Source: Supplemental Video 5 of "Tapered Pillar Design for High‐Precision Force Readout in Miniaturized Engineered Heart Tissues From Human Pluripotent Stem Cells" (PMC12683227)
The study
The authors grow miniature human heart tissues around pairs of flexible, transparent silicone (PDMS) pillars and compare straight with tapered pillars, and tapered pillars of different stiffness. Each tissue starts from about 31,500 cells derived from human induced pluripotent stem cells (70% cardiomyocytes, 15% cardiac fibroblasts, 15% endothelial cells) in a collagen/Matrigel gel.

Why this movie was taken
It appears to be one of the contraction-assay recordings used to track pillar displacement. It is a single transmitted-light view with no fluorescent marker: opaque tissue around two transparent pillars, rectangular in cross-section. Assays were done on days 7, 10 and 14, at 37 °C, without stimulation or with electrical pacing at 1 or 2 Hz. The caption does not give the pillar angle, stiffness, day or pacing for this file. Recordings are described as 10 s at 100 frames per second; many frames in this file are repeats. No scale bar.

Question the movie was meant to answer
Do the tissue and pillars move during the recording, and if so, how far, in which direction and with what timing?

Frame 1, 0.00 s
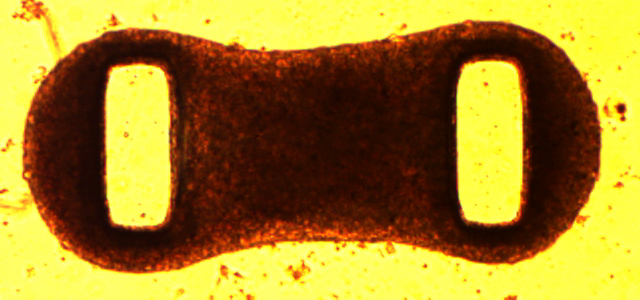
The system is a miniature human heart tissue, in which iPSC-derived cardiomyocytes, with fibroblasts and endothelial cells, are held in a collagen/Matrigel gel anchored around two flexible silicone pillars. The cells have already remodelled the gel into one continuous dense band: it encircles both pillars, its free edges curve inward to a waist between them, and it absorbs and scatters most of the transmitted light except at its thinner margins. In engineered tissues generally, fibroblasts do much of this compaction, and the resulting passive tension against the anchors helps cardiomyocytes align along the long axis; no individual cells or sarcomeres can be resolved here.

In a working tissue, each action potential admits calcium through L-type channels and triggers further release from the sarcoplasmic reticulum. Myosin then shortens the sarcomeres, gap junctions synchronise the cells, and the band pulls the pillars toward each other. As calcium is cleared, the bent pillars recoil and re-stretch the tissue. Pillar displacement therefore reports force, once stiffness is known.

The tissue is now intact and seated on both pillars, which probably already carry some resting tension. One frame cannot show whether it is relaxed or mid-beat, so this spacing serves only as a provisional reference.

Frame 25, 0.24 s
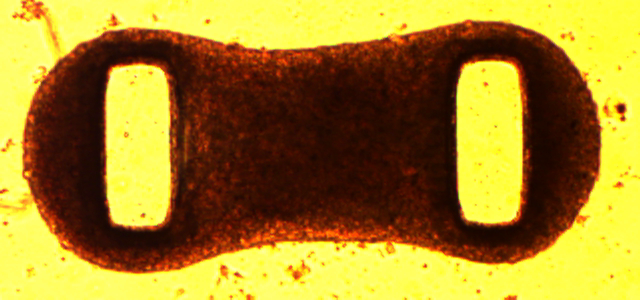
The tissue rests and then begins a contraction within this quarter second. Until about 0.16–0.18 s both pillars keep their spacing and the free edges hold their place. In that state cytosolic calcium would be low, few crossbridges cycling, and pillar recoil balancing passive tension in the matrix.

From about 0.20 s the cardiomyocytes shorten. One free edge of the waist bulges outward first, by just under 0.5% of waist width at 0.24 s, while the opposite edge has not yet moved out. Both pillars have also started inward by 0.24 s, together closing their spacing by about 0.1%, and a narrow translucent strip beside one pillar's inner face starts to brighten.

Inward movement of both anchors identifies this as active pull rather than relaxation. The earlier bulge at one edge may mean that side activates first or simply yields more easily; without a calcium or voltage signal the two cannot be separated.

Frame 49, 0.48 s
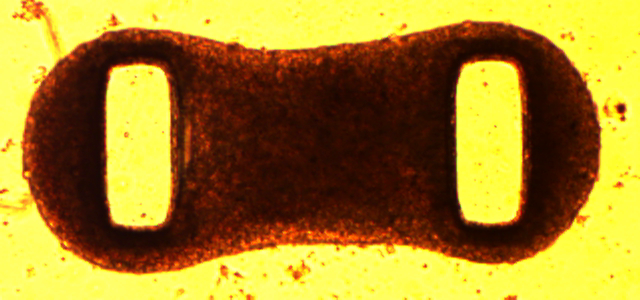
The tissue is now contracting to its peak, pulling both pillars toward each other. Both walls of each pillar move inward, fastest near 0.26 s, and spacing reaches its minimum at about 0.46 s, about 0.5% below rest. Tissue debris outside stays put, so this is not movement of the whole view.

As the band shortens it thickens sideways, as muscle of nearly constant volume must. The edge that moved first peaks near 0.28 s and then partly falls back; the opposite, more mobile edge bulges later and further, by about 1.2% of waist width, and slows after 0.40 s. Total broadening is about 1.5%, and tissue in the middle shifts toward the mobile edge, so the two sides do not contract identically.

The tissue beside one pillar moves toward the middle two to three times as far as the pillar does, while the translucent strip between them brightens and widens slightly. Probably a thin slit opens there as tissue draws off the pillar's inner face.

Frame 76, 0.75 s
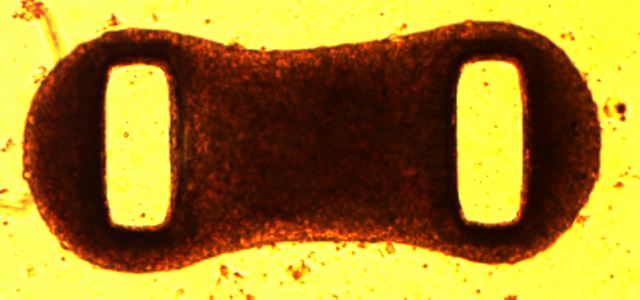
The tissue is relaxing, and both bent pillars recoil outward. They hold near their innermost positions until about 0.53 s, are halfway back by 0.60 s and have returned almost fully by 0.70 s. The mobile free edge follows slightly later: it stays bulged to about 0.57 s, is halfway back near 0.63 s and is close to rest by 0.75 s. The opposite edge, which bulged first, is the slowest to settle.

Over the same interval the strip beside one pillar fades and the tissue there moves back toward the pillar, as expected if re-lengthening closes a small gap. Underneath, SERCA would be clearing calcium and crossbridges detaching, while elastic matrix and silicone restore length.

The pillars stay more than half deflected for about 0.32 s, with rise and fall each taking roughly 0.15 s. The sideways shape lags the pillars' recoil, perhaps because the viscous gel and cells redistribute slowly after force has dropped.

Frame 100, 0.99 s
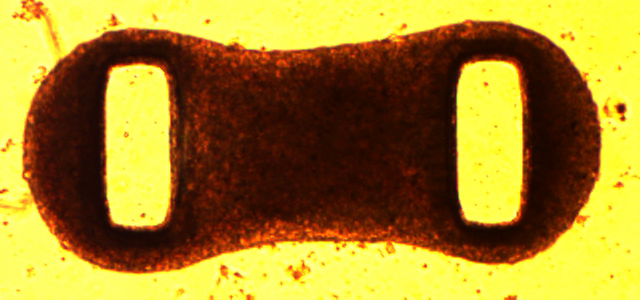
The tissue is resting between beats. From 0.75 to 0.99 s both pillars stay at the spacing they had before the beat, the mobile free edge settles by under 0.1% of waist width, and the strip beside one pillar is nearly back to its dim state. Only the opposite free edge is still creeping back, and it finishes during this pause. This matches the state before the contraction began, so it is diastole: cytosolic calcium is probably low, with few crossbridges attached, and passive matrix tension balances the silicone while the cardiomyocytes await their next depolarisation or pacing pulse.

The quiet also constrains rhythm. With onset near 0.2 s, a tissue following 2 Hz pacing should have begun another beat near 0.7 s, and none appears. If the file plays in real time, that argues against 2 Hz capture. Pacing at 1 Hz predicts a new onset near 1.2 s, whereas spontaneous beating could come at another time. One cycle cannot separate these.

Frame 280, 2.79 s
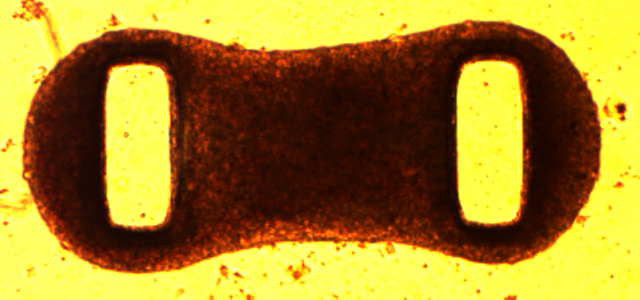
The tissue completes two more contractions, so the first event was part of a recurring beat. One begins near 1.2 s and is at full pull by 1.45 s. The next follows rest from 1.80 to 2.17 s: the tissue is shortening by 2.30 s, fully broadened at 2.42–2.54 s and largely relaxed by 2.67 s. In each, the pillars draw together by about 0.5% of their spacing, the mobile free edge bulges by about 1.2% of waist width, and the strip beside one pillar brightens as neighbouring tissue moves toward the middle. This supports lengthwise shortening with sideways thickening.

Onsets near 0.2, 1.2 and 2.2 s are about 1.0 s apart. That fits 1 Hz, whether paced or spontaneous, and again argues against 2 Hz capture. Pillar spacing returns to the same resting value after each beat, so there is no lasting shortening: SERCA and sodium–calcium exchange probably clear calcium well before the next beat, letting elastic recoil restore length.

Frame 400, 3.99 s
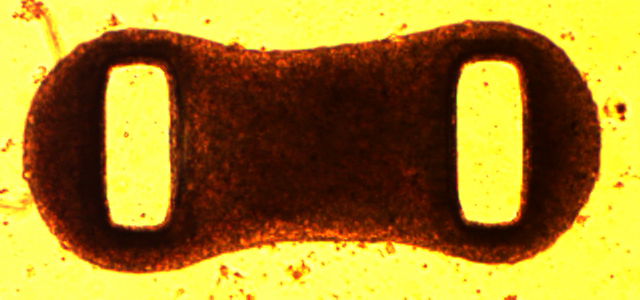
The tissue fires one more beat and returns to the same resting shape. It rests to just before 3.2 s, is close to its full pull by 3.39 s, has begun to relax by 3.59 s and is close to its resting shape by 3.79 s. As before, the mobile free edge bulges out by about 1.2% of waist width, and the strip beside one pillar brightens while tissue next to it shifts toward the middle.

This onset follows the last by 1.0 s, so four successive beats now keep the same interval. That regularity suits 1 Hz pacing, though steady spontaneous firing remains possible.

The unchanged resting shape suggests that calcium clearance keeps up with the rhythm. Both pillars move in and back with the beat, again by about 0.5% of their spacing together. The central tissue shortens more than that, by roughly 1%, so part of the contraction probably stretches tissue near the anchors instead of bending silicone. Without pillar stiffness, this displacement cannot be turned into force.

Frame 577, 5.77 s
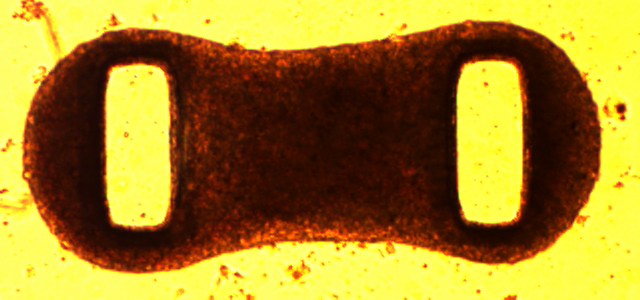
The tissue contracts and relaxes twice more on the same schedule, which makes a stable rhythm near 1 Hz more secure. One beat begins near 4.2 s and has reached full pull by 4.46 s. The next follows rest from 4.77 to 5.15 s: the tissue is shortening by 5.27 s, fully broadened at 5.40–5.52 s, mostly relaxed by 5.65 s and close to rest at 5.77 s. Onsets near 0.2, 1.2, 2.2, 3.2, 4.2 and 5.2 s favour 1 Hz pacing over spontaneous firing, without proving it.

At 5.27 s the strip beside the pillar has reached about two-thirds of its full brightening, both pillars are about halfway in, and the mobile free edge has made only about a quarter of its excursion. The opposite free edge is already fully out. Lengthwise pull therefore leads the later sideways bulge; the strip is probably also a sensitive optical indicator of small strain.

Resting waist and pillar spacing match those at 3.99 s, so no resting tone has visibly accumulated. Calcium removal and elastic recoil probably complete well within each cycle.

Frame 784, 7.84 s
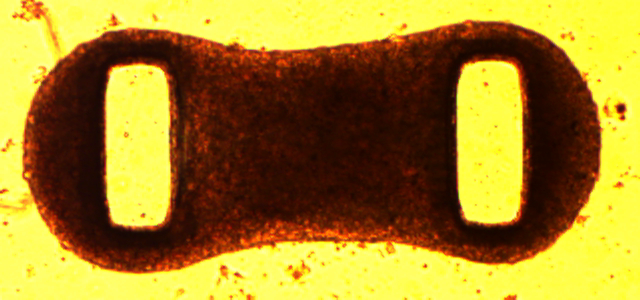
The tissue is still cycling between the same resting and contracted states, with beats beginning near 6.2 and 7.2 s and no visible change in resting shape or beat size. In the second, it rests from 6.85 s to about 7.2 s. At 7.22 s the first-moving free edge is already bulging; at 7.35 s the pillars are about 90% of the way in, at 7.47 s the tissue is broadest, at 7.59 s the pillars are about halfway back, and by 7.72 s it is nearly at rest. Seven cycles after the first onset, the period is still 1.0 s. That strengthens the case for 1 Hz pacing, though a steady intrinsic pacemaker could do the same.

The strip beside the pillar is almost fully bright at 7.35 s and still bright at 7.59 s, when pillar recoil is half complete. Because it comes on early and fades late, its brightness probably levels off once the slit beside the pillar is open, so it marks timing better than amount of strain.

Each beat again draws the pillars together by about 0.5% of their spacing. With a long rest each cycle, calcium clearance probably finishes before the next excitation.

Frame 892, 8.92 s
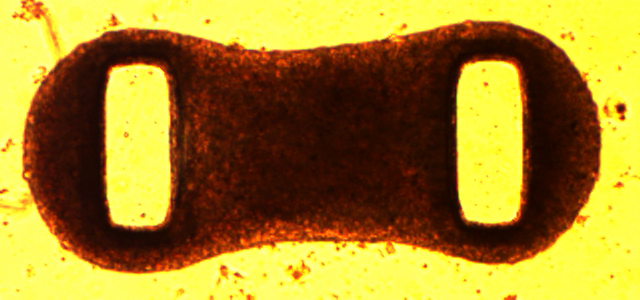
The tissue completes one more full beat and settles back into the same resting state, with no visible drift in tone or beat size. It rests through 8.20 s, is broad with the strip beside the pillar bright by 8.38 s, and at 8.56 s the pillars have begun to recoil while the mobile free edge remains almost fully bulged. It is close to rest by 8.74 s. The onset falls on the eighth cycle after the first, so the near-1 Hz rhythm holds to the end of this interval. The strip is still bright at 8.56 s, as in the previous beat.

At 8.38 s both pillars sit inward of their resting positions, and inner and outer walls of each move the same way, as expected if the tissue truly pulls its anchors together. The closure is about 0.5% of pillar spacing, the same as in earlier beats. The cardiomyocytes may be working against pillars stiff relative to their force; without knowing stiffness, small movement cannot be equated with weak force.

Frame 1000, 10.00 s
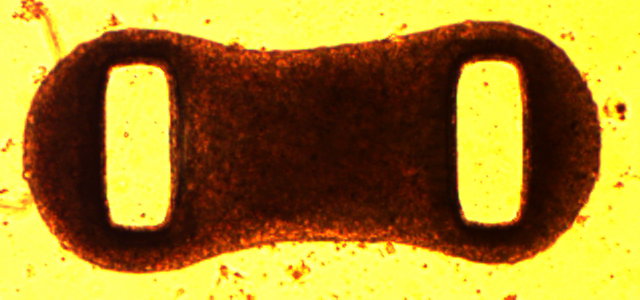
The tissue completes its final recorded beat and returns to its resting shape, so it ends the movie as it began. It rests through 9.10 s, has pulled the pillars about halfway in by 9.28 s, is at full contraction at 9.46 s, has mostly relaxed by 9.64 s and is at rest by 10.00 s. This ninth cycle after the first keeps the period at 1.0 s, consistent with 1 Hz pacing or a steady intrinsic rhythm.

The strip beside the pillar is moderately bright at 9.28 and 9.64 s and brightest at 9.46 s. At both partial stages it is further toward its maximum than the pillars are, so it is graded but rises most steeply at small strain, consistent with a narrow slit opening early and closing late. At 9.46 s both pillars are again inward by about the same small amount as in every earlier beat.

The tissue therefore beats regularly, and each beat bends both pillars slightly while the band thickens sideways. The stable resting shape suggests that calcium clearance and elastic recoil keep pace, although calcium was not measured.

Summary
This engineered heart tissue contracts once per second, pulls both pillars slightly toward each other each time, and returns to the same resting shape. Its cardiomyocytes probably follow the usual cycle: excitation raises calcium, crossbridges shorten the coupled tissue, then calcium removal and elastic recoil from matrix and silicone restore length. Neither calcium nor voltage was recorded.

The tissue rests until about 0.18 s, then shortens. Pillar spacing is smallest near 0.46 s and back to rest by about 0.75 s, while the waist broadens by about 1.5%. Ten such beats occur, with onsets near 0.2, 1.2, 2.2 s and so on to 9.2 s. The pillars stay more than half deflected for about 0.32 s per beat. Beat size is alike throughout, and resting pillar spacing stays within about 0.03%, so no fatigue or rising tone is visible.

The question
Largely answered. Tissue and pillars both move, ten times, with a period of 1.00 s. Both walls of each pillar move inward and back, while debris beside the tissue stays put; together the pillars close their spacing by about 0.5%, each contributing a comparable share. Pull rises from 10 to 90% in roughly 0.15 s and falls in about the same time. One free edge bulges first, peaking near 0.28 s in the first beat; the other follows and travels further, about 1.2% of waist width.

The displacement is less than two pixels in total here, so its size is approximate although its timing and direction are clear. Without scale or stiffness, neither absolute distance nor force follows. Five other recordings from this study, of different-looking tissues, repeat at the same 1.00 s period. Independent tissues would hardly share that by chance, so 1 Hz pacing is very likely, though no stimulus is visible.

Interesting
1. A strip beside one pillar transmits more light during every beat, without a matching change at the other. Tissue there moves inward two to three times as far as its pillar, whereas at the other end tissue and pillar move by similar amounts. Most simply, a thin slit opens as tissue draws off the pillar's inner face; local thinning or pillar tilt could contribute. Side-view imaging with embedded beads could separate these, and a myosin inhibitor should abolish any of them.

2. The two free edges do not bulge together: one moves first and then partly falls back, while the other moves later and further, and the middle of the tissue shifts toward it. One side may be excited earlier, or cardiomyocytes and matrix may be unevenly distributed. Confidence in the timing is high, in the cause low. Voltage or calcium imaging would test activation order; staining for sarcomeres, fibroblasts and collagen would test structure.

3. The central tissue shortens by roughly 1%, about twice the fractional closure of the pillars. Tissue near the anchors probably stretches, so pillar displacement alone would understate local shortening. Measured the same way, pillar closure in the five other recordings runs from about 0.2% to 1.4%, so this tissue's pull is not unusually small in displacement. Whether stiff pillars or low force limits it needs pillar calibration; raising external calcium would then show whether the tissue has force in reserve.

